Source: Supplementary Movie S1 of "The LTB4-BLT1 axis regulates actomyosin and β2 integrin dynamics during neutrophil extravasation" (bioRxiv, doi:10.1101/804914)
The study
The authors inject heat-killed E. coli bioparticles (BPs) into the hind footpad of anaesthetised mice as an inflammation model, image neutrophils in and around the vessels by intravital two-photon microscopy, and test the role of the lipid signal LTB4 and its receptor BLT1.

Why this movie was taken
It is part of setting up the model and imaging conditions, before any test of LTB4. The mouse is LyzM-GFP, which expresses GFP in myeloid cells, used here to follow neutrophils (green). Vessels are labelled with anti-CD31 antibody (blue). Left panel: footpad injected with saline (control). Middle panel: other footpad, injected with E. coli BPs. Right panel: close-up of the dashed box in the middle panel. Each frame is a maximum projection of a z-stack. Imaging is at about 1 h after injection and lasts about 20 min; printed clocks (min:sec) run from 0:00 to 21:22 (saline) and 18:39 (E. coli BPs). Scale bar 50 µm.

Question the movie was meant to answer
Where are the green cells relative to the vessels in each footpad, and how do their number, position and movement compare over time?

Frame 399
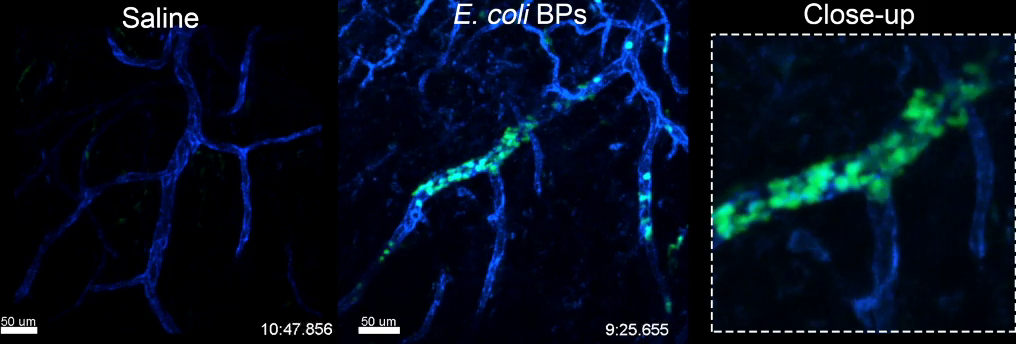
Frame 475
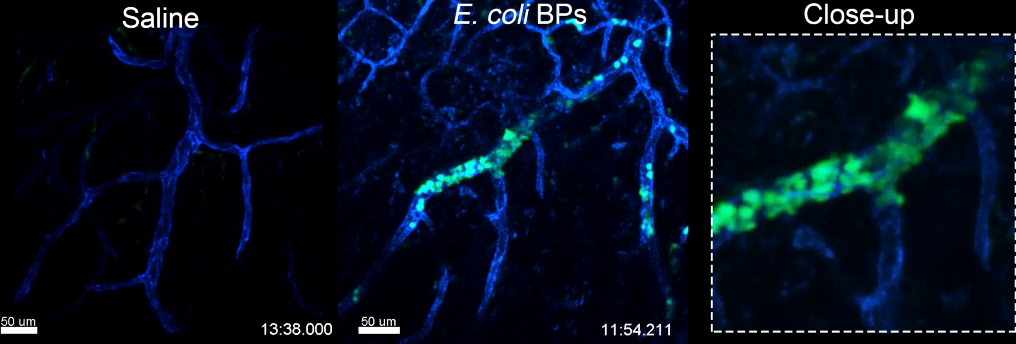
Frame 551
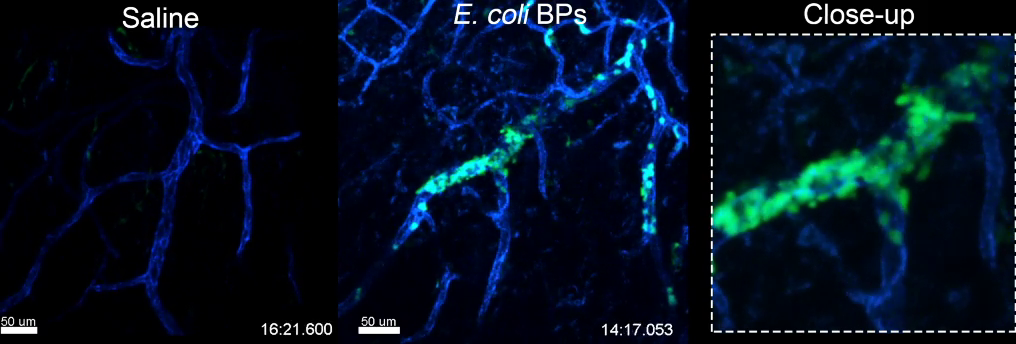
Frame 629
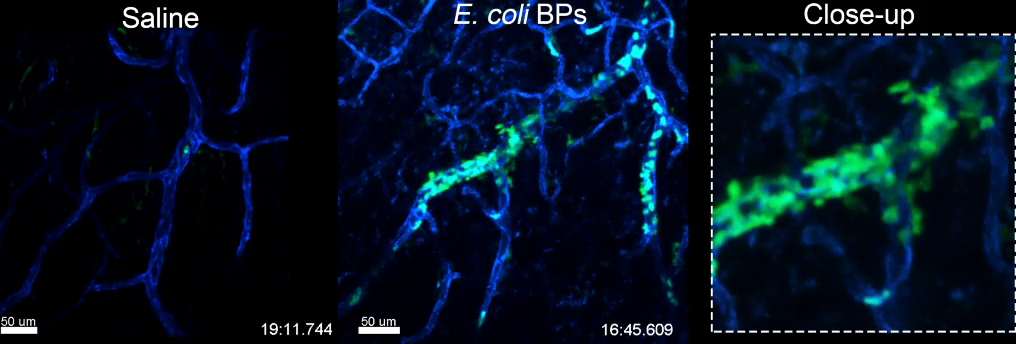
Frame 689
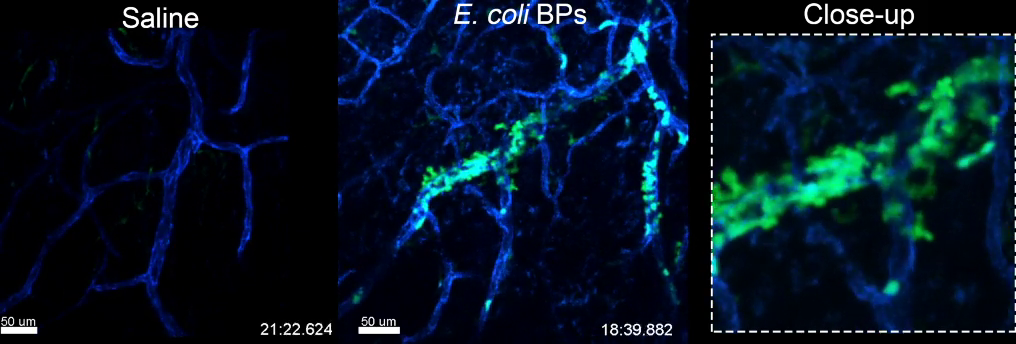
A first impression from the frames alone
Outward protrusion begins at several separate sites almost together, whatever the residence time of the cells. Seen: for about 13 min nearly all neutrophil signal keeps within the vessel outline. Between frames 518 and 586 the mass lobes, a slender cell separates on the opposite side, the side-branch cell stretches along the outer wall face, and the segment edge roughens. The parallel vessel, which filled later, is also fringed by the end. Independent crossing clocks would give staggered starts, with the first-arrested cells leaving first. Near-synchrony suggests a shared trigger, such as a relayed signal (LTB4 is a candidate, untested here), local cell density, or a common change in the endothelium. Focus drift exposing the outer wall is the main alternative.

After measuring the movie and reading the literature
Neutrophil exits: first signs staggered, synchrony unproven
White blood cells push out of inflamed vessels at six measured places in one movie field, but their first outside signals are spread over about nine minutes while the later, larger outgrowth is more bunched, and slow focus drift plus the lost identity of packed cells mean that this movie cannot show that one shared signal released them.

What this movie cannot settle comes first. The claim needs each cell's arrest and crossing time in 3D, focus correction, and the same pile-up without BLT1. None could be run: the file is a maximum projection of one inflamed field of one mouse, and cells lose identity in the pack.

The breakout is real. Green signal appears outside the wall at six of six measured sites, on the distal arm, side branch, crowded segment and parallel vessel, while five control regions off the vessels stay at zero. At least one cell separates from the mass, which drift alone would not produce.

Containment until frame 518 is not supported. An elongated cell lies beside the distal mass from frame 399, and bulges sit at the side-branch mouth and parallel vessel by about 470-477.

Whether starts are synchronous depends on what counts as a start. The first small sustained signals span 8.9 min, with one of six sites in the claimed 13.2-15.4 min window. The two earliest may include lumen cells in tilted vessel. An edge test finds 24 of 35 sites moving, from 10.3 to 18.2 min, with four of 24 in the window, or seven of 19 at a stricter intensity cut. Against a purely staggered reading, larger outgrowth (40 um2) begins within 3.5 min at all six sites, four of them in the window. Most toy simulations of independent delays produce such tightness in only 0-8% of runs (15-26% with many cells per site and a shorter delay), though delays are assumed and thresholds were chosen afterwards. A single sharp trigger would predict much tighter timing.

Two ordinary causes could bunch the outgrowth. Signal in the analysed field rises almost fivefold. Focus also shifts: capillaries brighten throughout, one fastest at 10-14 min. Independence from residence time is untested: fill time shows no significant correlation with onset, but is poorly measured.

No opened movie repeats this pile-up. In S4, off-vessel objects rise gradually from zero to five with Alox5-/- cells; the WT count shows no build-up because wall-hugging cells are missed.

The authors state that cells accumulate and extravasate, and arrowhead these sites in Fig. S1A. I found no timing analysis. Fig. 1 shows LTB4 and BLT1 are needed for extravasation, not that they synchronise it. The nearest opened paper concerns neutrophil-primed hotspots (PMC10407253), not timing across sites.

Verdict: extravasation is already shown; early probes look staggered, bulk outgrowth moderately bunched, and a shared trigger cannot be judged here.

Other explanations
1) Focus or field drift bunches the appearance (about 25% as main cause of the bunching). For: capillaries brighten throughout and one ROI rises fastest near 10-14 min. Against: drift begins minutes earlier, lateral drift speed has no unique jump, and at least one cell detaches relative to fixed structures.
2) Shared trigger: relayed LTB4, crowding or endothelial change (about 15%). For: 4 of 6 sites in the window at 40 um2, tighter than most independent-delay simulations; BLT1 and neutrophil LTB4 are needed for extravasation in the paper. Against: 1 of 6 at 10 um2, 4 of 24 edge sites; several left-segment sites start at 16-18 min; a model of one sharp trigger (0.7 min jitter) gives SD 0.2-0.6.
3) First arrested, first out: not testable here. The long-occupied distal cluster is among the early sites, but a cell entering the side-branch mouth at about 9.8 min is at its outer wall by about 11.7 min, and rho is not significant.

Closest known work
Nearest opened: PMC10407253 (passages): adhered neutrophils prime endothelial hotspots for a second wave in vitro; most of the first wave crossed within 5 min. Same: earlier neutrophils influence later exits. Differs: place and efficiency, not timing across sites.
PMC9672103 (passages): exit hotspots near mast cells, consecutive exits, about 20 min crawling on pericytes. Same: several exit sites on a venule. Differs: no synchrony.
PMC6303217 (passages): neutrophil CXCL2 at junctions guides self-directed crossing. Same: neutrophil-made cue. Differs: local and cell-autonomous.
PMC8437435 and PMC12083915: search entries only.
Left as new: only the threshold-dependent bunching of bulk outgrowth in one field, which is unproven.

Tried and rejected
Phase correlation mis-tracked the close-up (a check failed on a library argument) and was replaced by windowed cross-correlation. Any single onset threshold was rejected because the answer changes between 30 and 40 um2. Two further ROIs were left out of the six: 'upper edge' never reached 10 um2 and 'below segment' only reached it at 16.0 min. My first version said S4 WT cells build up outside step by step; the count did not support that for WT, so it is withdrawn. Repeated display frames were checked: real sampling is about 5.7 s, so minute-scale timing is unaffected.

